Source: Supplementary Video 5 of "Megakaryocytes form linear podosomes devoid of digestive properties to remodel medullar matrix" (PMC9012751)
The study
The authors culture mouse bone marrow progenitors with thrombopoietin so that they mature into megakaryocytes, the cells that make platelets. They examine podosomes, small F-actin-based structures that connect a cell to the extracellular matrix, in cells on fibrillar collagen I (Horm collagen).

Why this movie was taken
It is one of several live recordings of podosome dynamics in mature megakaryocytes (3 days of differentiation). The cells express Lifeact-GFP from a lentivirus; green reports F-actin, and the paper uses it to visualise podosomes. No mutation or drug is mentioned for this movie. The cells were cultured on 100 µg/ml collagen for 5 h. Single panel, confocal videomicroscopy; collagen is not shown as a separate colour. One frame every 43.9 s according to the supplement; 104 frames, so about 75 min if every acquired frame is included. No clock or scale bar is visible in the frames supplied, and the pixel size is not given.

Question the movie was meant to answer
Do the F-actin structures of a mature megakaryocyte on collagen I change in number, shape, position or arrangement over time, and if so, how?

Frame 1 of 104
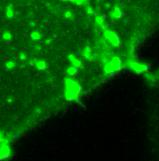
A mature megakaryocyte is spread on fibrillar collagen I and holds it through many separate actin-rich contacts. Lifeact-GFP reports F-actin across the cell. In podosomes generally, Arp2/3 and WASp build a branched actin core, while integrins, talin and vinculin surround it and link it to the matrix. Cores usually turn over within minutes, and myosin II tension helps organise them. In other work, matrix degradation is strong in the dot podosomes of megakaryocyte progenitors and falls as the cells mature; on collagen I, mature megakaryocytes also form linear podosomes, built from dots that align and fuse along fibres, which pull on collagen rather than digest it (PMC12364889). Dot-like contacts are thought to breach the vessel wall. The recording asks whether these structures stay put or form, dissolve, move, fuse or split.

At the start, the cell interior carries scattered round F-actin puncta of varied size, the form expected of single dot podosomes. Nearer the edge, actin gathers into larger, elongated masses, some lined up in a row; they may be clustered podosomes or short linear ones on a collagen fibre, which is not visible here. Signal saturation hides any separate cores inside them. Several big masses sit on the cell margin, which bows inward between them, as if contractile cortex were pulled taut between anchored points. A thin process leaves one mass, either a filopodium or a retraction fibre. A single frame cannot show which structures are growing or dying.

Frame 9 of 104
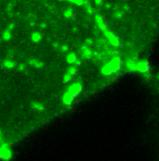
Over about six minutes the megakaryocyte remodels its contacts one by one: some podosome-like puncta dissolve while others grow, and several stay in place. One interior punctum stretches, then fades into two dim fragments, and two near the top of the view shrink. An elongated contact above the large edge mass separates into two puncta. One then enlarges while its partner dwindles, so close neighbours are probably controlled locally by the balance of Arp2/3-driven assembly and disassembly. New puncta also appear nearby, including one between this group and the edge mass.

That mass narrows from a broad block into two joined lobes and becomes slightly longer, which favours a cluster of cores being rearranged along one axis, with actin loss or incipient splitting both possible. The contact at the corner of the margin instead gains actin and takes on two lobes. The aligned contacts slim and fill their seam to make a more even rod, perhaps guided by an unseen collagen fibre. The thin process disappears, and the margin advances into the bays on both sides of the corner contact, suggesting local spreading rather than wholesale retraction.

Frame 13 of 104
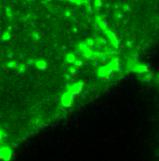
Over about three minutes, the megakaryocyte loses actin at some contacts while building it at others, so turnover remains local rather than cell-wide. In the interior, two dim, joined fragments give way to one compact, bright punctum, one side strengthening as the other fades. A site that looked to be dissolving can therefore rebuild, probably through renewed Arp2/3-driven branching on adhesion proteins still in place. Meanwhile a bright round punctum above it fades, and a short streak near the edge vanishes within one 44 s interval, though leaving the focal plane could also explain so abrupt a loss.

Near the edge, the contact between the large mass and the rod stretches toward the mass and closes about a third of the gap between them, a sign of directed growth rather than random turnover. Beside the rod, a punctum grows into an elongated cluster, and a thin actin strand strengthens from it toward the rod and neighbouring mass, perhaps linking cores or following collagen. The pair above the large edge mass keeps shrinking. That mass pinches further between its lobes but has not split, while the corner contact loses its inner lobe, showing that parts of a cluster can disassemble separately.

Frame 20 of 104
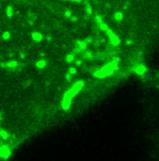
The megakaryocyte keeps its main adhesion sites but rebuilds the actin at them over about five minutes. The interior punctum that had been fading grows again in place over two to three frame intervals, and then holds steady. This is a second case of renewal at one site, supporting the idea that adhesion or matrix cues persist there and restart Arp2/3-driven assembly, although a return to the focal plane is possible. Another punctum beyond the rod also grows, while one beside the rod's end brightens and then dims.

The elongated cluster near the rod breaks into separate, weaker puncta as its linking strand fades, so that connection was transient. By contrast, the large edge mass fills its pinched waist and becomes one slim, curved band; the earlier hint of splitting did not lead to separation. Its neighbour lengthens too, so the two grow toward each other and the gap between them shrinks by about a third, perhaps along unseen collagen or by joining cores. Beside them the margin moves steadily outward, by roughly half a contact's width, so the cell spreads slowly here while its contacts lengthen.

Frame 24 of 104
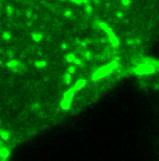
The megakaryocyte now pushes its margin outward at the corner contact, its fastest edge movement so far. For about 90 s that contact changes little; then, over the next two frame intervals, its actin broadens and a Lifeact-rich protrusion extends across the formerly empty space beyond it. Such speed suggests a burst of actin polymerisation, probably Arp2/3-driven, using the contact as a foothold, perhaps along unseen collagen. A neighbouring cell entering from outside the view remains possible. The bay beside it stops advancing and slips back slightly.

Elsewhere, turnover stays local. The two edge contacts keep growing toward each other and halve the gap between them, even as the curved mass narrows again at its waist without splitting, so this constriction is reversible. The rod shortens by losing actin at its end farther from the margin, while its other end holds, so one end of a contact can disassemble on its own. The punctum beyond the rod, recently growing, dwindles steadily as another strengthens farther out; these look like separate sites rather than one moving podosome. The remnants of the cluster beside the rod fade further.

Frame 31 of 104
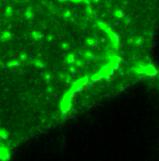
The megakaryocyte withdraws the corner protrusion it had just sent out, so that advance was exploratory rather than lasting spreading. The corner contact stays broad and actin-rich for about 90 s, then loses its outer actin and shrinks to a smaller mass, while cell-free space widens beside it. Probably the new edge found too little adhesion to resist cortical tension; a neighbouring cell backing away is not excluded.

Actin instead builds at the aligned contacts. The curved edge mass fills its waist again and lengthens toward its neighbour, which joins a brightening punctum at its far end and reaches toward the rod. The three now form an almost continuous arc, which favours core addition along a shared guide, perhaps an unseen collagen fibre or a cortical tension line. The margin beside them creeps outward.

In the interior, several small puncta appear and the cluster remnants keep fading. Beyond the rod, the dwindling punctum regrows as its outer partner disappears, a third case of renewal at or near an old site.

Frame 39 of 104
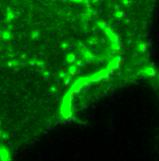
The megakaryocyte joins two edge contacts into one continuous actin band, while the rod beside them becomes more segmented. The gap between the curved mass and its neighbour closes about halfway through this roughly six-minute interval, and the neighbour slims as it joins. Both contacts keep their positions, so they probably fuse by adding actin across the gap, perhaps as new cores along a shared guide, rather than by sliding together. The rod stays separate and narrows into bead-like segments, favouring a row of cores with unequal actin turnover.

The corner contact loses much of its inner actin within about two frame intervals, then persists as a compact remnant. Next to the band's outer end, the margin recedes late and a thin process appears, probably a retraction fibre still attached to matrix, though a filopodium is possible.

Interior turnover continues: two puncta near the top of the view disappear, a streak breaks into weak dots, and one punctum in the old cluster area rounds up and brightens.

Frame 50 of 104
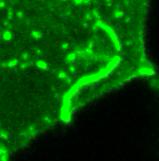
The megakaryocyte keeps its fused actin band while the membrane around it advances abruptly and then withdraws. Within a single 44 s interval, about two minutes in, the margin moves outward between the band's outer end and the corner contact and on the band's other side, and the edge becomes sharper and straighter. A bright flap lies just beyond the margin at that moment and is gone one frame later. This fits a ruffle or sheet settling onto the matrix, though a slight focus change could add to it; the pattern of puncta does not jump. Over the next six minutes the margin beside the corner draws back past its earlier line, so this spreading does not last. The thin process disappears as the edge advances. On the other side of the corner the margin also draws inward and Lifeact strengthens along the edge, probably contractile cortex under tension. The corner contact shrinks, then rebuilds as an elongated mass.

The band slims and gaps near its inner end for about 90 s, then reseals, while its outer end extends slightly. Its course hardly changes, so local replacement of actin along a persistent guide fits better than sliding. The rod smooths into a thin arc and briefly lengthens away from the band. In the interior, two weak neighbouring dots give way to one bright punctum, while others near the band fade.

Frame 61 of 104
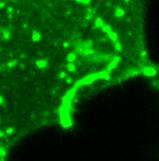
The megakaryocyte's edge pulls inward around the outer end of its actin band while that contact grows outward. Over about eight minutes the margin hollows on both sides and the band's tip advances by about half its own width, so growth and retraction together leave the tip projecting as an anchor point. Actin thickens at this end, and the corner contact becomes rounder and fuller, so both may be reinforcing under cortical, probably myosin-driven, tension. A small tuft beside the tip lasts only a frame or two, a failed protrusion or a retraction remnant.

The band loses actin near its inner end, opens a narrow gap for about three minutes at the place where it had gapped before, then reconnects with a kink. A second waist narrows midway without breaking, and the rod becomes beaded again. These recurrent constrictions favour linked cores with unequal turnover over one uniform cable.

In the interior, one punctum appears and disappears within minutes, a long-standing one fades late, and another strengthens in a short column. Beside them, diffuse Lifeact gathers into a patch, perhaps a loose actin network or unresolved new cores.

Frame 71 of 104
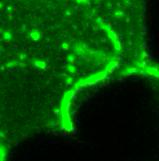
The megakaryocyte briefly throws out an actin-rich sheet beside the outer end of its band, then takes it back. Lifeact appears beyond the margin across a dark gap, sharpens into a bright-edged fold, moves back against the margin and fades within about five minutes. A similar flap lay beyond this stretch of edge earlier, so the cell probably ruffles here repeatedly, arching out of the focal plane and folding back for lack of adhesion; a bleb or a neighbouring cell's edge is possible. The margin there ends slightly farther out, partly refilling the hollow, while on the band's other side it keeps retreating.

The band keeps its course, extends a little farther at its tip, slims there and straightens its kink early; its mid-band waist persists. A small punctum forms on its flank and stays, probably a new core beside the cluster. The corner contact elongates and sprouts a fine actin meshwork.

In the interior, the top punctum of the column almost disappears for about three minutes and then rebuilds in place within two to three frame intervals, a clear renewal at a lasting site. Another forms beside a long-lived punctum and dissolves within minutes. The diffuse patch weakens without resolving into cores, which favours a loose actin network.

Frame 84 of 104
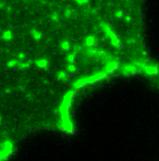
The megakaryocyte builds a new podosome-like core at the edge of its diffuse actin patch while its long band comes apart. Faint at first, the punctum becomes bright within about 90 s, enlarges for some three minutes more, then holds, and the patch sharpens into a streak reaching toward the band. My earlier reading of the patch as only a loose network now looks too narrow, as it may feed or mark a site of core assembly.

The band's mid-waist opens, and a short segment beside it joins the inner part, so the gap ends up farther out. This further favours linked cores that regroup over one cable. The rod loses its inner end and straightens, while the corner meshwork condenses into two lobes, and the contact at the far end of the margin rebuilds.

In the column, the lowest punctum fades as a neighbour takes its place, probably a new core rather than movement. Another interior punctum flares and fades within minutes. The anchored outer end barely moves.

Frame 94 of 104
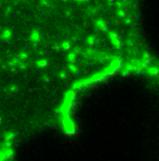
The megakaryocyte splits its rod in two while the inner part of its band fuses into one smooth piece, so fission and fusion proceed side by side. A waist appears in the rod within about two minutes and thins, while the rod's dim far end gains actin, until a round punctum stands apart from a short segment. Both pieces stay on the old line, which suggests uneven actin loss and gain among linked cores rather than cores pulled apart. The inner band swells mid-length, then slims as its internal boundary disappears; a narrow constriction still marks it off from the outer part, where the flank spur persists.

The diffuse patch sharpens briefly, then fades as the new core beside it shrinks. This parallel decline fits a shared actin supply but does not prove it. In the column, the top punctum dims clearly, without vanishing, and recovers in place within minutes, so the site that renewed itself before does so again. The corner contact breaks into smaller clumps, and the contact at the far end of the margin loosens into a meshwork, while the band's tip barely moves.

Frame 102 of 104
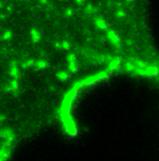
The megakaryocyte seals one joint in its actin band while opening another, so its chain of contacts regroups without leaving its course. The constriction between inner and outer parts fills over about three minutes and the flank spur fades. Meanwhile the inner end pinches into a compact mass that stays joined by a thin bridge. Local actin gain and loss along a lasting guide still explains this best. The divided rod stays in two pieces.

In the interior, diffuse clumps resolve into a row of puncta, and two puncta at its far end become linked by a strand, possibly along unseen collagen. The bright punctum in this row dims and then rebuilds in place, as does the column's lowest one, which ends larger; another flares and fades within about two minutes. The core beside the diffuse patch disappears while the patch persists weakly, which weakens the idea of a tightly shared actin supply. The corner contact's clumps condense again, and the margin above it spreads outward, perhaps supported by that strengthened anchorage.

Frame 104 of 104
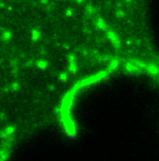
The megakaryocyte dismantles weak interior contacts within about 90 s while keeping its strongest ones. Of the two strand-linked puncta, the upper dissolves mostly in the last 44 s interval and the lower dims to a soft spot as the strand fades, so their link was transient. The weaker puncta in the row and a pair above it also fade, yet the bright punctum between them holds. Such selective loss argues against bleaching or a general focus shift and fits local actin disassembly. The column's lowest punctum becomes compact without disappearing.

The band keeps its course and the rod remains divided. A small punctum returns on the band's flank, so the spur's site had not been lost. The corner contact regroups into two masses joined by a strand, and the contact at the far margin loses actin, leaving a compact punctum.

Over the whole recording, contacts formed, dissolved, fused and split around lasting sites, with little convincing migration of individual cores. Collagen guidance is plausible but remains unseen.

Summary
A megakaryocyte holds collagen through many actin contacts, each renewed locally. Other work shows that podosome cores form by Arp2/3-driven branching and are coupled to matrix through integrins; Lifeact reports only their F-actin. At 0 min this cell had round interior puncta and separate, thick masses near its edge. Two edge masses lengthened toward each other from the start: the gap between them was under half its first width by 14 min and about a fifth by 17 min, and it closed for good around 25 min. The resulting long band, probably a linear podosome, then persisted, with a separate rod continuing the arc. Its outer tip kept extending until about 54 min, by some three contact widths in all, then nearly stopped. The band repeatedly constricted, gapped and resealed (near its inner end at 31–33 and 40–42 min; midway at 61 min, closed by 71 min), and the rod split between about 61 and 68 min. Meanwhile interior puncta appeared, dissolved or regrew within minutes, though a few sites lasted throughout. Beside the band the margin spread slowly for 14 min, jumped outward within one interval at 30 min, then retreated to about its starting line by 61 min, probably under cortical tension. A corner protrusion at 17 min was withdrawn by 22 min.

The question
Largely answered for shape, position and arrangement. Separate masses (frame 1) elongate (frame 20), fuse into a long band (frames 36 to 39), part and regroup (frame 84) and rejoin (frame 102), with growth, loss, fusion and fission on one lasting course. Individual puncta come and go, but their number is nearly steady: about 17 at a time in one interior region during the first 45 min and about 15 later, a small fall that dimming of the whole signal could explain. Interior sites stay put and the band's tip advances; clear migration of single cores is not seen. This matches other reports that dot podosomes of mature megakaryocytes align and fuse along collagen I into linear podosomes that pull on the matrix rather than digest it (PMC12364889). With only Lifeact, a saturated signal and invisible collagen, this movie alone cannot prove that the band consists of podosomes, follows a fibre or pulls on it. One cell cannot show how typical this is.

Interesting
First, puncta often regrow where they faded (frames 13, 20, 31 and 71; one site in the column dims and recovers twice). Adhesion proteins or matrix cues may persist and restart actin assembly. Confidence is moderate to good, since neighbours stay bright meanwhile, though focus could mimic some cases. Image Lifeact with vinculin or talin in z-stacks.

Second, the band's tip grows outward for most of an hour while the margin beside it first spreads and then retreats, so its growth does not simply follow the edge. It may extend along a fibre and resist cortical pull. I am fairly sure of the geometry, but the mechanism is a guess. In the study's recording with labelled collagen, actin bands lie along fibres and a thin fibre shifts, so sliding of the fibre itself must also be tested. Image collagen by reflection, then inhibit myosin II or ablate the band.

Third, thick masses become a narrow band whose gaps recur at a few places (frames 44, 56 and 84). Linked cores confined by a shared guide would explain this better than one uniform cable; the study's fission recording, where such a band breaks into a row of beads on its own line and partly rejoins, supports this. Confidence is moderate to good. Use unsaturated super-resolution imaging with cortactin or WASp, actin photobleaching, and fibrillar versus non-fibrillar collagen.

